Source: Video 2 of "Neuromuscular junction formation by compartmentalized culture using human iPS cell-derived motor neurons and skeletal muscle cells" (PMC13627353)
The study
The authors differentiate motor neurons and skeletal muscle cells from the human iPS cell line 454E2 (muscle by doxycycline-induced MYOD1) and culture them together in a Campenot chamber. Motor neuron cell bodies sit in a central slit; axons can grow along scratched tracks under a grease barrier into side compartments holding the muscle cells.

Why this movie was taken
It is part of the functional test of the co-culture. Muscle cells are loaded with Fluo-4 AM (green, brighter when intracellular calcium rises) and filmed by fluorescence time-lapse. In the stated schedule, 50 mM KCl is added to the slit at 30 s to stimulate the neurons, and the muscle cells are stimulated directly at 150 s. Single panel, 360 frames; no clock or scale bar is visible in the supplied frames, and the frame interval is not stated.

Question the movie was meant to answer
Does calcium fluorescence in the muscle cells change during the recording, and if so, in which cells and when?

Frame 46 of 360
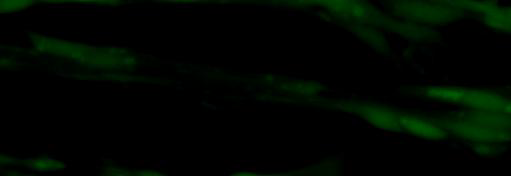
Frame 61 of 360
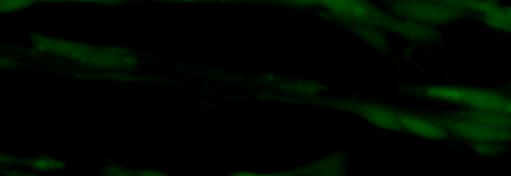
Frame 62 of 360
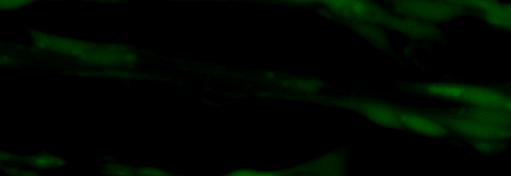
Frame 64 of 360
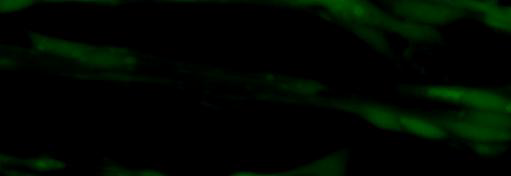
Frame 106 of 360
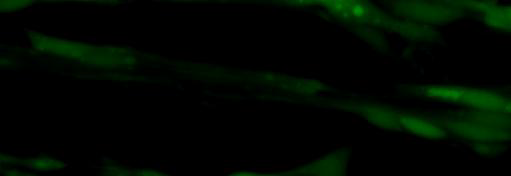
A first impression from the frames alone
Cells with slow unsynchronised rises respond weakly to the late step, and quiet cells respond strongly. Seen: the wedge cell, spotted upper-cluster cell, touching pair and brightest bundle cell make the clearest slow rises before frame 302 but gain little at frames 303-313. The lens, spindle, elongated upper-cluster and broad bundle cells are nearly flat or declining earlier and then rise strongly. The tapered cell and strand are partial exceptions that do both. Inference: the culture may contain two cell states. One could be poorly excitable (myoblast-like or non-muscle) with IP3 or entry-driven slow calcium signals. The other could be more differentiated, with Cav1.1-dependent depolarisation responses. Cells already raised could also have emptier stores or inactivated channels, or a compressed dye response. If states differ, a slow rise after slit KCl need not mark an innervated muscle cell.

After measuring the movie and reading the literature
Few slow-calcium cells ignore direct potassium
In six films of a lab-grown nerve-muscle culture, 14 of 18 cells with a slow calcium rise still brightened when potassium was added directly and 4 showed no clear response of their own, so there is no clean split into two cell types.

The strongest evidence goes against the claim as written. Over six movies 14 of 18 cells with a slow rise do not meet my criterion for lacking a clear step of their own when direct KCl arrives. The pooled anticorrelation is weak (-0.15, p=0.17) and becomes +0.18 without movie 2. In movie 5, slow risers B and C step by 84-86 levels. The proposed refutation condition is largely met, and cell identity cannot be tested from these films.

Within movie 2 the pattern is visible. The wedge, spotted, arm and brightest cells rise slowly by 25-46 levels and step by only 4-9, while the spindle, lens, broad and top-left cells are flat or falling and step by 28-62. The absolute correlation is -0.68 (n=18), but in dF/F only -0.15. The touching pair was misplaced: both cells step strongly.

A narrower result survives. Four of 18 slow risers, and 0 of 30 quiet cells, had a step below 0.35 of baseline that was no brighter inside the cell than around it (criteria chosen afterwards, p=0.016 overall, p=0.33 without movie 2). For the spotted, brightest and movie 3 main cells, the step image does not resemble the cell, so their faint brightening is probably neighbouring light. The ring test alone also fails in three quiet cells. If right, this sits awkwardly with the paper's 'increased fluorescence in all cells'.

Three of these four cells were still raised when KCl arrived, so a refractory state is a serious rival; the spotted cell is the only one back at baseline, and published KCl recovery takes about 4 min. Against it, several other raised cells did step.

Timing matters more for the paper's use of the assay. In movies 1 and 2, 7 of 12 slow rises had begun before the frame-62 jolt that I take as slit KCl at 30 s; 5 of 12, including movie 1's large rod, had not. If that clock is right, slit KCl did not start those seven. It does not show what did.

Supplementary Figure S3A plots one pair that fits the claim, and S3B one that opposes it. Figure S1 does not bear on it. Main Figure 5 could not be opened.

The nearest work separates myotubes from undifferentiated cells by KCl response. Slow heterogeneous signals in reserve cells and slow transients in excitable myotubes are also known. I conclude: probably an ordinary consequence of a mixed, immature culture, with cause untested.

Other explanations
1. Refractory after or during the slow rise (empty stores, inactivated channels), about 30%. For: 3 of the 4 non-responders were still raised, top-right having peaked about 5 s before; a MyoD-converted equine myotube study reports KCl recovery in about 4 min (PMC4141859), longer than every gap here, so even the spotted cell does not exclude it. Against: strand (pre/base 2.21), movie 3 top-right (1.45) and movie 5 B, C, D (1.21-1.38) were raised too and still stepped.
2. Out-of-focus light, overlap and edge-cut cells as the main cause of the pattern, about 15%. For: it explains the small apparent steps and perhaps the 'both' cells; the ring test also fails in 3 quiet cells. Against: it does not explain why an isolated core shows no own step.
3. Dye or display ceiling as the main cause, about 5%. For: movie 3 main reaches about 230 of 255. Against: spotted, wedge and arm stood at 33, 1 and 6 levels before the step and had reached 83, 35 and 42 earlier.
4. Uneven KCl delivery, under 5%. Weak and strong cells lie side by side; half-rise is at frames 304-307 nearly everywhere, top-left 312.
Separately, the movie 2 correlation as a general rule is probably selection or chance (pooled p=0.17, sign reversed without movie 2).

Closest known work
Nearest: PMC6166488 (opened). Inducible-MyoD equine iPSC myotubes, Fluo-4, 75 mM KCl; compares myotubes with undifferentiated cells. Same: KCl response as a readout of differentiation. Differs: separate cultures, no slow rises in the same cells. Left as new: only the per-cell comparison of slow rise and KCl response in this human co-culture, including 4 of 18 slow risers without a clear own step.
PMC9140175 (opened): human reserve cells beside myotubes, heterogeneous IP3- and entry-dependent signals. Differs: serum stimulation, no KCl comparison in the passages read.
PMC4827232 (opened): depolarised myotubes give a fast transient and a slow one peaking 60-100 s later, so slow signals can belong to excitable muscle. Differs: 7 of 12 rises here start before the inferred stimulus.
PMC4141859 (opened): KCl recovery in about 4 min in MyoD-converted equine myotubes.
PMC6516829 (opened): glutamate stimulation of neurons with BOTOX and d-tubocurarine controls, not found in the source passages read.
PMC11222430 and PMC6179271 (opened): nothing on this relation in the passages read.

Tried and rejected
Tile correlation: -0.30 in movie 2, but +0.39 in movie 1, +0.41 in movie 4 and +0.47 in movie 5. Step-fraction metric (-0.62) rejected because the slow amplitude is in its denominator. A step/slow ratio criterion (under 0.35) was set aside for the same coupling; it would count 9 of 18 risers, including movie 1's rod and arm, which have clear steps of their own. Drift, duplicate frames and uneven delivery checked and rejected. Saturation rejected for cells at or below baseline. Synchronous early rises in movies 5 and 6 (already climbing before frame 30) were not used in the timing count.

